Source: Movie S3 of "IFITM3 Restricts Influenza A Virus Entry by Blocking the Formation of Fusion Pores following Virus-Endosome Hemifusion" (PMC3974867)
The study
The authors follow single influenza A viruses entering living cells, with or without over-expressed IFITM3, an interferon-induced membrane protein that restricts infection, to find which step of virus entry it affects.

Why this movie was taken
It is the example from MDCK cells stably over-expressing IFITM3. Virus (A/PR/8/34) was bound in the cold, then warmed to 37°C on the microscope. Green is AF488 on viral surface proteins, a reference for tracking and for focus changes. Red is vDiD, a dye loaded into the viral membrane at self-quenching concentration; it brightens if it spreads into another membrane. Confocal; the methods give three Z-stacks about 2 µm apart every 7–8 s, but the exact interval in this file is unsure. One panel; the clock shows time after warming, about 35:01 to 44:32 (min:s). Scale bar 5 µm. A white arrowhead is drawn in the first frame; its meaning is not stated.

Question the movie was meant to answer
Does the red signal of a single virus change relative to its green signal in an IFITM3-expressing cell, and if so, when and how quickly?

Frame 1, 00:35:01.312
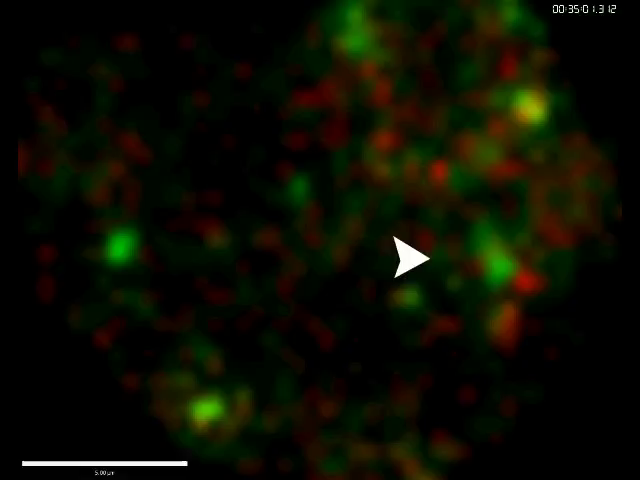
Influenza A virions are being carried through the endocytic pathway of an MDCK cell that over-expresses IFITM3. In other work, haemagglutinin binds sialic acid, the cell internalises the virion, and acidification of maturing endosomes refolds haemagglutinin so that it pulls the two membranes together. Their outer leaflets merge first (hemifusion); a pore must then open to release the viral genome. IFITM3, unlabelled here, resides largely in late endosomes and lysosomes, so it could act on delivery, acidification, lipid mixing or pore opening. vDiD tests lipid mixing: diluted into the endosomal membrane, it should dequench while AF488 stays on the viral proteins. It cannot by itself show that a pore has opened.

At 35 min after warming, a few virions or small clusters stand out by AF488 among many weaker puncta. The particle just beyond the arrowhead, probably the one to follow, is strong in AF488 and weak in vDiD, as expected of a still-quenched envelope; a vDiD-rich spot beside it looks separate. Two other particles already carry both signals, which could mean earlier lipid mixing or incomplete quenching. The scattered vDiD-only puncta may be dye already in cell membranes, or background. One frame cannot distinguish these, nor confirm that each particle is inside an endosome.

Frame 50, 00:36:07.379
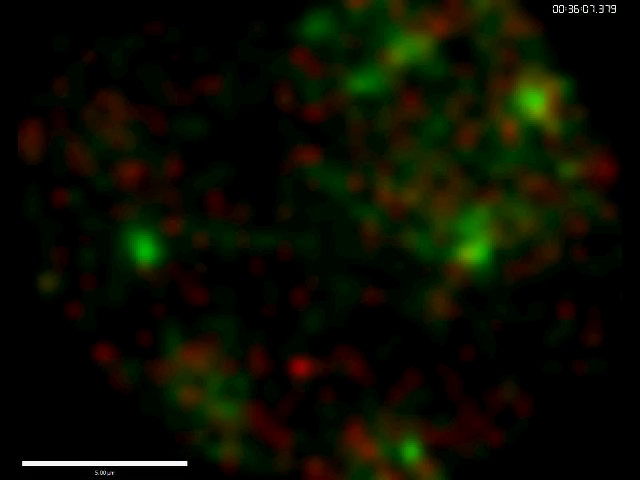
The virion or cluster beside the arrowhead has not visibly undergone lipid mixing in this minute: its AF488 persists and vDiD shows no sustained rise. Its vDiD contribution flickered up about 12 and 24 s in, and weakly again later, falling back each time within one or two images. Dye released into an endosomal membrane should give a more lasting rise, so overlap with neighbouring vDiD-rich spots, a focus change or noise fits better. This could mean that the compartment is not yet acidic enough, or that haemagglutinin has not yet brought the membranes together; pH is not reported.

The particle crept almost 1 µm inward while the AF488-rich particle across the cell wobbled and shifted the opposite way, so this is not stage drift. Such slow movement fits carriage in endosomes, probably with little sustained motor transport.

The two particles with both signals now look weaker as evidence of earlier mixing: one fluctuates in vDiD, while the other's compact AF488 spot dispersed, probably by defocus or cluster separation. Most vDiD-only puncta do not persist, which favours background or passing vesicles.

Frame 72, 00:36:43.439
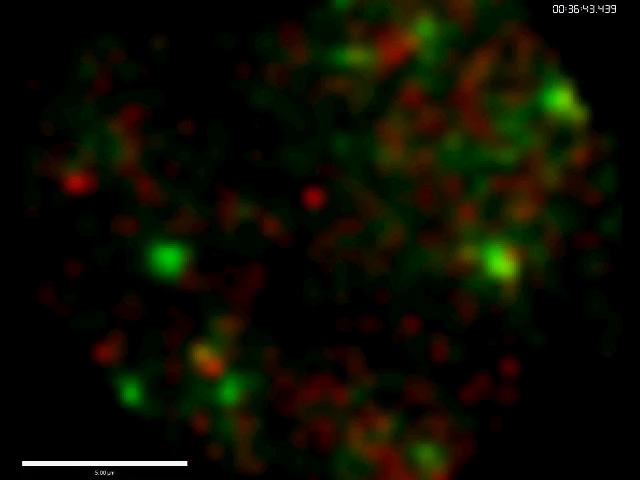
The virion or cluster marked by the first arrowhead still shows no clear lipid mixing at 36:43. It remains strong in AF488, but vDiD overlaps it partly and on and off, at 36:19 and again from 36:37, reaching about half the AF488 level. That exceeds most vDiD in the speckled region around it, so a first, partial dye transfer is possible, but neighbouring dye-rich vesicles fit as well. Nothing here shows a block by IFITM3, since late or failed acidification or fusion-incompetent haemagglutinin would look the same.

It moved about 0.7 µm overall, mostly in one 1 µm step after its AF488 dimmed around 36:25, probably through defocus. The AF488-rich particles at the margin and across the cell drifted 0.3–0.5 µm roughly the same way, so part of this step is probably a shift of the cell or stage, and it is weak evidence for endosomal transport.

The virion across the cell stays compact with almost no vDiD, the cleanest example of a still-quenched envelope. The margin particle gained and lost vDiD repeatedly, unlike lasting dequenching. Near the opposite margin, a hazy AF488 group resolved into separate puncta, probably through focus or endosomes moving apart. One punctum there now overlaps strong vDiD, a possible lipid-mixing event only if it persists.

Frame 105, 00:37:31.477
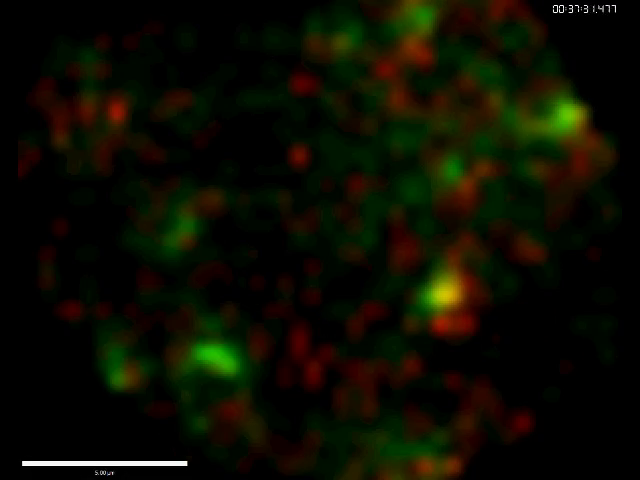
The virion or cluster first marked by the arrowhead may have begun lipid mixing despite IFITM3. Its AF488 fell from 37:01 to 37:13, probably through defocus. By 37:19 AF488 had recovered and vDiD had risen from about a third of its level, and more only in the dimmest image, to roughly equal it; both still overlap at 37:31. Focus alone should not raise that ratio, so dequenching into an endosomal membrane is plausible. However, vDiD lay about 0.3 µm to the trailing side of AF488, so a neighbouring dye-rich vesicle or movement between channel exposures remains possible. Persistence will be the test.

Transport changed before the dye did. The particle ran more than 2 µm between 36:49 and 37:01, then turned and travelled nearly 3 µm inward from 37:07 to 37:31, while others moved well under 1 µm. This fits motor-driven endosomal transport, probably along microtubules with a switch of direction.

The virion across the cell shows no sustained vDiD rise, and its AF488 has become diffuse, probably through defocus. The earlier candidate near the opposite margin lost its strong vDiD, regained it around 37:19–37:25 and lost most of it again by 37:31, weakening that possible mixing event.

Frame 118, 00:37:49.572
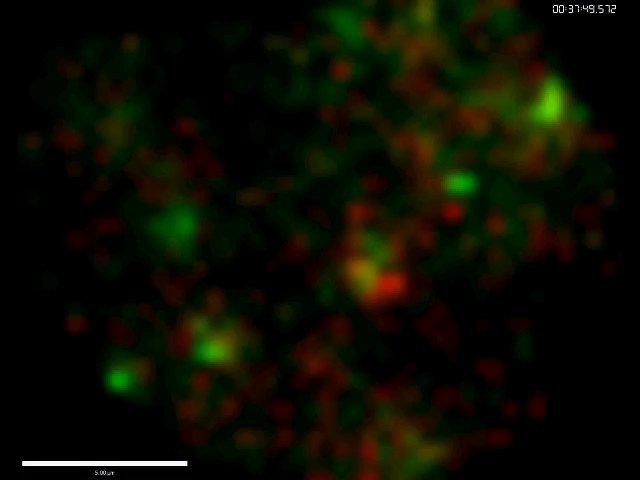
The virion or cluster suspected of lipid mixing keeps its vDiD while it is carried farther into the cell, so dequenching into an endosomal membrane is more plausible than a passing overlap, even with IFITM3 over-expressed. The vDiD has now accompanied it for about 30 s, staying close to the AF488 level through 37:43, three times its usual share before 37:19.

The particle covered another 2.4 µm or so in 18 s, while the AF488-rich particle at the margin moved well under 1 µm, which supports motor-driven endosomal transport.

The two signals do not coincide fully: vDiD repeatedly lies on the trailing side, and by 37:49 it is centred about 0.5 µm from AF488, which has dimmed, probably through defocus. Dye spread through a larger endosome or a dye-rich vesicle travelling with it could explain this, as could motion between channel exposures. The high vDiD/AF488 ratio now is therefore weaker evidence.

The virion across the cell remains AF488-dominated, with only slight vDiD overlap, so it shows no sustained mixing.

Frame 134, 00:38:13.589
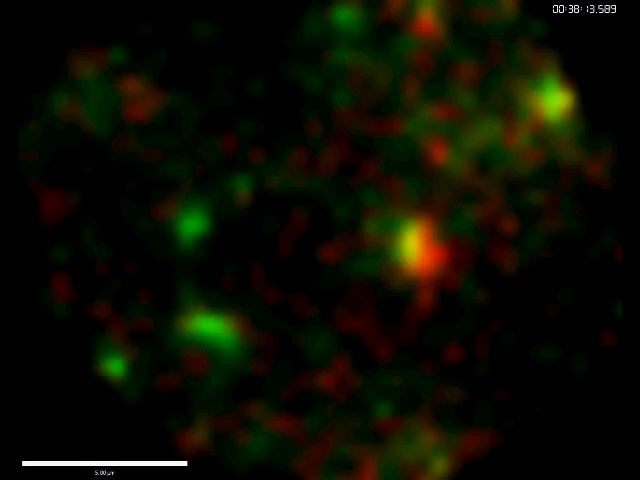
The virion or cluster carried inward now looks more likely to have undergone lipid mixing despite IFITM3. Its vDiD dipped relative to AF488 at 37:55, overlapped it almost concentrically within a fainter halo at 38:01, then became strong again by 38:13. The dye has now accompanied it for nearly a minute, longer than a chance encounter would usually last. Hemifusion that spread dye into the endosomal membrane fits this; a dye-rich vesicle tethered alongside remains possible. Whether a pore opened is not reported.

The particle paused, then moved about 1.4 µm back toward the margin in the last 6 s while others barely shifted. This reversal suggests opposing motors on its endosome. The stronger vDiD stayed on the same flank, now the leading one, which weakens motion between channel exposures as the explanation for the offset.

Virions across the cell stay AF488-dominated, probably still unfused. The margin particle's vDiD rose only in the last frame.

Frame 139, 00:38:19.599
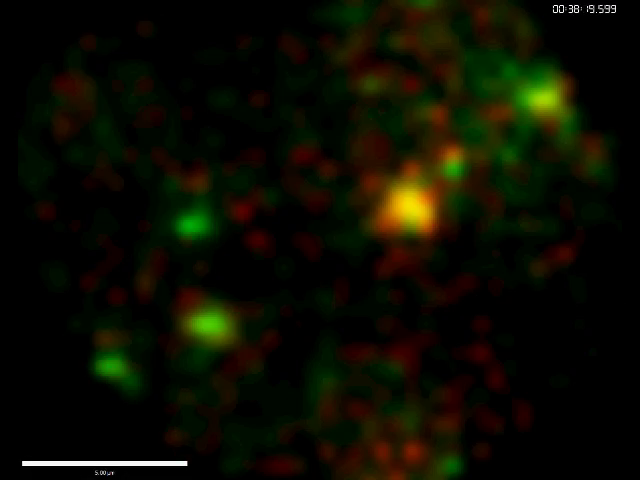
The virion or cluster being carried through the cell now holds its AF488 and vDiD together, which strengthens the case for lipid mixing despite IFITM3. Six seconds ago the dye sat mostly on one flank; now both signals are strong and nearly concentric, with vDiD extending slightly beyond the AF488 core. Hemifused virus would look like this, its labelled proteins staying in one spot while the dye spreads through the surrounding endosomal membrane. The lost offset weakens my earlier suggestion of a lasting dye-rich flank; the compartment may have rotated, although a tethered vesicle above or below the virion could also overlap it. AF488 brightened too, so better focus probably explains part of the vDiD increase.

The particle moved about 1.1 µm, turning by roughly 55° from its last run, while its neighbours barely shifted, so its endosome probably switched tracks or was pulled by competing motors.

Across the cell, one AF488-dominated particle gained slight vDiD overlap, too briefly to call mixing; its neighbours show no clear rise.

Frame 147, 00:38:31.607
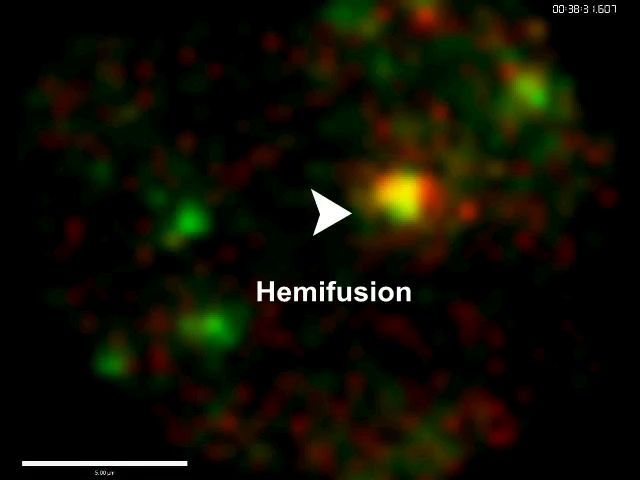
The authors label this particle as undergoing hemifusion, and its dye behaves accordingly: the virion or cluster keeps strong vDiD around a compact AF488 core for another 12 s, while AF488-dominated particles across the cell show no lasting rise. Lipid mixing can therefore probably occur despite IFITM3 over-expression. vDiD still cannot show whether a pore follows; if IFITM3 acts after hemifusion, this dye could spread without genome release.

The vDiD-rich flank returned at 38:25 and persists beside the core, although the particle has drifted only about 0.4 µm. Motion between exposures is thus unlikely; dye spread unevenly across an endosome, or an adjoining vesicle, fits better. The slow drift suggests that motor transport has paused.

The label marks the bright phase, but the ratio first rose near 37:19, so mixing may have begun a minute earlier and progressed in two stages: vDiD roughly tripled then, and rose again around 38:13–38:19. The labelled particle is very probably the one the first arrowhead marked, since it can be followed through every image between the two with no rival nearby.

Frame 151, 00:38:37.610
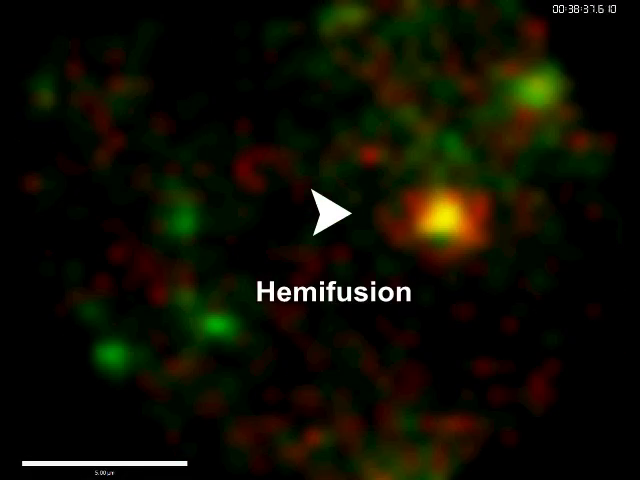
The virus-carrying endosome has resumed moving, and its vDiD now surrounds the virion or cluster instead of sitting mainly on one flank. The AF488 core stays compact while vDiD extends past it on most sides, in an uneven halo roughly 2.5–3 µm wide. This supports hemifusion: lipid dye spreads through the surrounding endosomal membrane while the labelled viral proteins stay together. Several small dye-rich vesicles clustered around the virus could look similar, and bright, slightly defocused vDiD would exaggerate the width. The compact AF488 is compatible with no wide fusion pore, through which viral glycoproteins could disperse, but a small pore cannot be excluded.

The particle moved about 1.4 µm in 6 s, back toward the nearer cell margin, while its neighbours moved only a few tenths of a micrometre, so the earlier pause was brief and motor-driven transport probably restarted. The virions across the cell remain AF488-dominated, so lipid mixing has not visibly spread to them.

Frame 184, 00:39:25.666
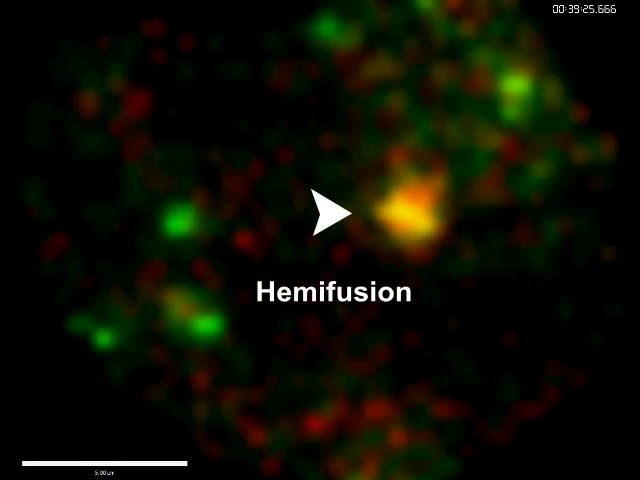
The followed virion or cluster keeps its vDiD dequenched for another 48 s, about two minutes after the ratio first rose. This sustained signal fits lipid mixing that has largely run its course in a closed endosome, where the dye has only limited membrane to spread into. From about 38:55, the ratio edges toward vDiD because AF488 weakens while vDiD itself stays level, so AF488 defocus explains this better than continuing dequenching.

The dye-rich projections around the core change from frame to frame, as a deforming endosome or jostling vesicles would. By 39:25 AF488 is broader and elongated, which weakens my compact-core argument against a wide pore; virions separating within a cluster, or focus, could also explain it.

The endosome jittered by about half a micrometre until 39:13, then moved roughly 1 µm inward while its neighbours barely shifted.

Across the cell, one AF488-dominated virion has vDiD beside it only at 39:01. At another, vDiD appeared at 39:07, then faded into a hazy patch about 1 µm from its bright core, probably a neighbouring vesicle or virion. The margin particle still carries variable, weaker vDiD.

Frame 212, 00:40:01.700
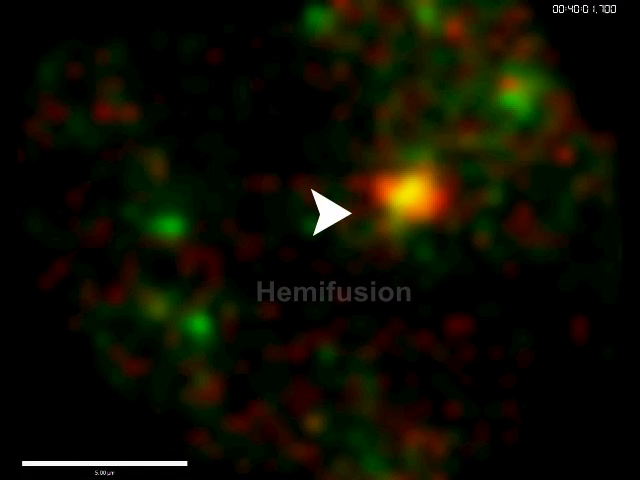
The endosome has almost stopped moving, and the virion or cluster in it stays in its lipid-mixed state. vDiD remains strong about 2 min 40 s after it first rose relative to AF488, and the ratio now fluctuates without a further clear rise. A plateau is expected once dye has spread through the available membrane, although bright, possibly saturated signals could hide a slow change. The fading label does not mark an end to hemifusion.

The AF488 core is compact again, so its earlier broadening was probably focus or reorientation rather than glycoproteins dispersing through a wide pore. The vDiD-rich flank shifts around the core, as a reshaping endosome or jostling vesicles would. After moving roughly 0.7 µm in 12 s, the endosome barely shifted, probably tethered or held by balanced motors.

The virions across the cell remain AF488-dominated. The hazy patch there now lies farther from its bright neighbour, supporting a separate particle, while the margin particle's vDiD varies in strength.

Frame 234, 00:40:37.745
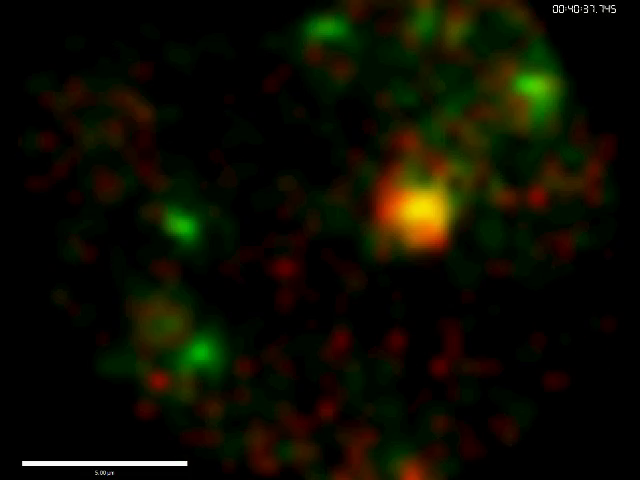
The virion or cluster remains in its lipid-mixed state, now more than three minutes after vDiD first rose relative to AF488, with no sign of another lasting change. AF488 makes up more of the combined signal at 40:25, but the balance returns within 6 s, so focus fits better than bleaching or further spreading of dye. The AF488 stays concentrated on the particle, so the viral glycoproteins have not visibly dispersed; a small pore remains possible.

The vDiD halo tightens to a small flank by 40:31, then both signals broaden at 40:37. Virions across the cell blurred and sharpened over the same frames, so focus probably explains much of this, rather than renewed mixing.

The endosome drifted only about 0.6 µm in 36 s, similar to its neighbours, so sustained motor transport is not evident.

Across the cell, the hazy patch reappears as a weak AF488 centre surrounded by faint vDiD. This could be another virion that has mixed lipids, but the patch was barely visible at 40:31, so it must persist to count. Its AF488-dominated neighbour shows no lasting vDiD rise.

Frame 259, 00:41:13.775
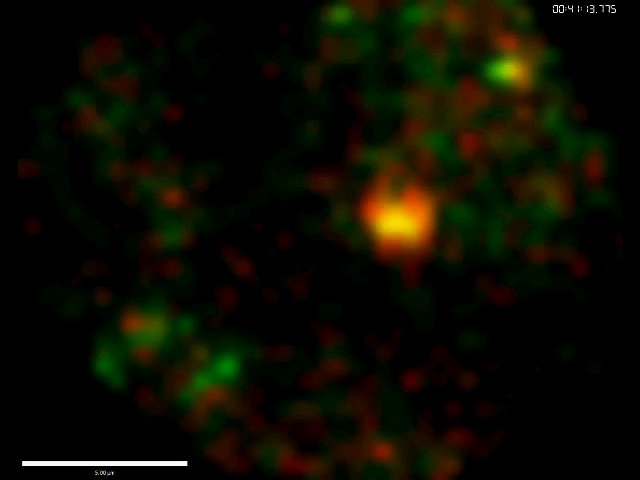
The virus-carrying endosome stays in its lipid-mixed state, about four minutes after the first rise in ratio, with no new step. The virion or cluster is mostly AF488 and vDiD together at 40:43, with a small dye flank, then shows a fuller vDiD halo by 41:07–41:13. Total vDiD stays level, so there is no sign of bleaching or loss of dye; focus or a turning, uneven endosome fits the changing halo. The labelled glycoproteins remain concentrated, so no wide pore is evident. The endosome drifted only about 0.7 µm, no more than other particles, so it is probably still tethered.

The margin virion deserves attention. Its AF488 carries vDiD in every frame from 40:43, somewhat more than in the previous half minute though no more than around 39:30–40:00, and on one side only at 41:13. Slow lipid mixing is possible, but so is a neighbouring vesicle. Across the cell, the hazy punctum again shows both signals weakly, another tentative candidate. One AF488-dominated virion there fades without a lasting vDiD rise, probably through defocus.

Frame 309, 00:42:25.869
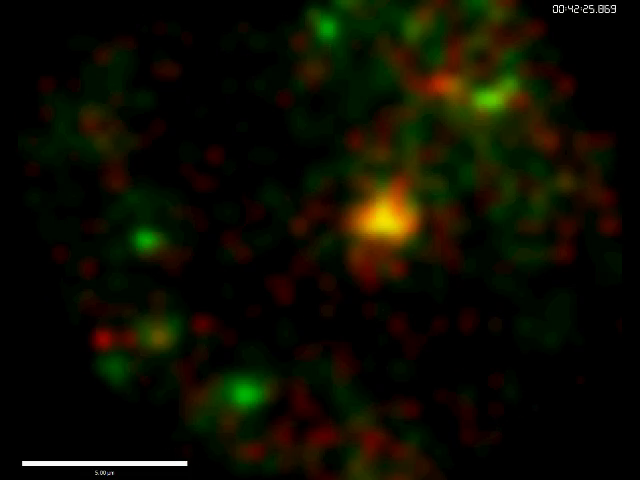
The endosome holding the virion or cluster stays lipid-mixed and nearly stationary, about five minutes after vDiD first rose relative to AF488. Its dye neither fades away nor shows another lasting rise, and the endosome ends only about 0.4 µm from where it began. A small AF488-rich extension, poor in vDiD, emerges from one side at 41:37–41:49 and is gone by 42:13. This is probably a second virion in the cluster or a passing punctum rather than glycoproteins dispersing through a wide pore, since most AF488 stays in the core. The uneven vDiD flanks keep shifting around it.

The margin virion keeps moderate vDiD until about 42:07, then loses part of it: by 42:25 its AF488 overlaps little vDiD, and the nearest dye-rich spot lies over 1 µm away, so slow mixing there loses support without being excluded.

Across the cell, the AF488-dominated virion that had faded sharpens again by 41:19 in the same place, as expected if it had left focus, and persists without lasting vDiD. Its hazy neighbour still carries both signals weakly and variably, so it remains only a candidate. Lipid mixing is clear in one particle.

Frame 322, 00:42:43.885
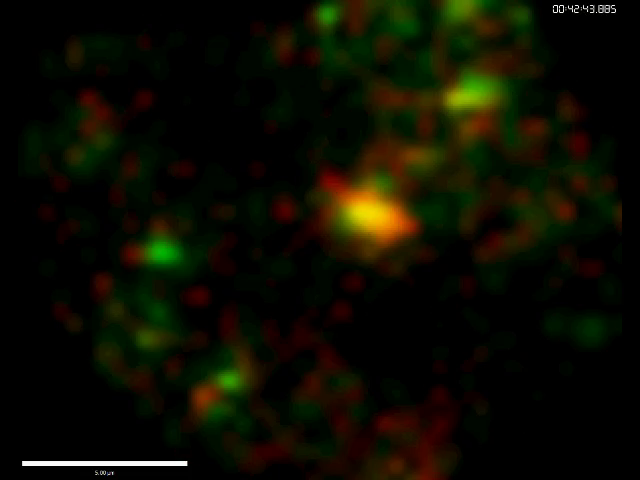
The virus-carrying endosome stays lipid-mixed and nearly stationary, about 5 min 20 s after vDiD first rose relative to AF488, so the dye is retained with no new step. The surrounding vDiD changes shape quickly: it forms a ragged halo around a compact AF488 core at 42:31, a flank on one side at 42:37, and two opposite ends of an elongated particle by 42:43. A reshaping endosome or jostling dye-rich vesicles would do this. The core also lengthens by 42:43, probably through virions reorienting within a cluster or focus; it is too brief to suggest glycoproteins dispersing through a pore.

The margin virion regained partial vDiD overlap from 42:31, roughly doubling what it held at 42:25, so lipid mixing there stays open; its dye still varies, and a neighbouring vesicle remains plausible.

Across the cell, two virions stay AF488-dominated, one gaining only an adjacent dye spot. Their hazy neighbour has become more diffuse, weakening it as a lipid-mixing candidate.

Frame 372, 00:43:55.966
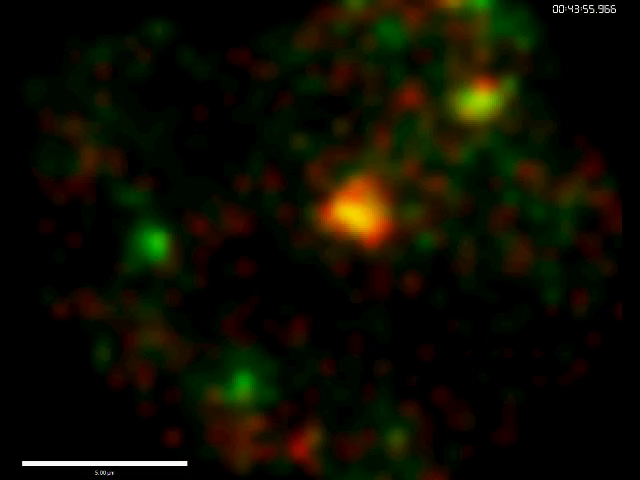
The virus-carrying endosome holds its dequenched vDiD more than six and a half minutes after the first rise in ratio, so the dye is neither diluted away into other membranes nor visibly lost by sorting. Its AF488 stays concentrated while vDiD-rich flanks move around it, forming two prongs at 43:31 and a fuller surround at 43:43, as in a reshaping endosome or jostling vesicles. The balance tips slightly toward vDiD by 43:55, which is too brief to call renewed mixing. The endosome ends about 0.4 µm away, still without sustained transport. Stalled hemifusion would look like this, but so would a small pore.

The margin virion remains an undecided lipid-mixing candidate. vDiD overlaps its AF488 at 43:07, separates into neighbouring spots at 43:19, then returns, and at 43:55 both signals are strong together with the most vDiD it has shown. Separation and return favour dye-rich vesicles beside it, but partial mixing in one member of a cluster could also do this.

Across the cell, two virions remain AF488-dominated; the dye spot beside one was gone by 42:55, so it was probably a passing vesicle.

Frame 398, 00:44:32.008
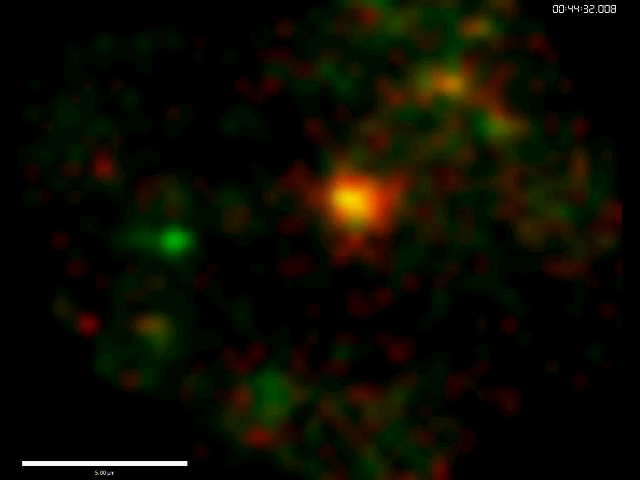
The virus-carrying endosome ends the movie still lipid-mixed and nearly stationary, about 7 min after vDiD first rose relative to AF488. Its dye shifts between one side at 44:07 and an uneven surround by 44:32, with no new step, and the AF488 stays concentrated. The virion or cluster therefore changed ratio within seconds to about a minute, then held. IFITM3 over-expression did not prevent lipid mixing here, so any block in this endosome would have to act later, for example at pore opening, which neither dye reports.

My treatment of the margin particle as one virion now looks wrong: its AF488 resolves into two puncta by 44:13, which end nearly 2 µm apart and dimmer, probably a cluster or two endosomes separating. Their independent movement could explain the fluctuating vDiD overlap. Its vDiD was strong at 44:01, and one punctum is richer in it in the last frame. Across the whole movie, this group's vDiD excess over its surroundings slowly rose roughly twofold while AF488 fell, so slow or partial mixing in one member remains possible.

Across the cell, one virion stays AF488-dominated while another blurs without a vDiD rise, probably through defocus. One clear event cannot show how often IFITM3 permits mixing.

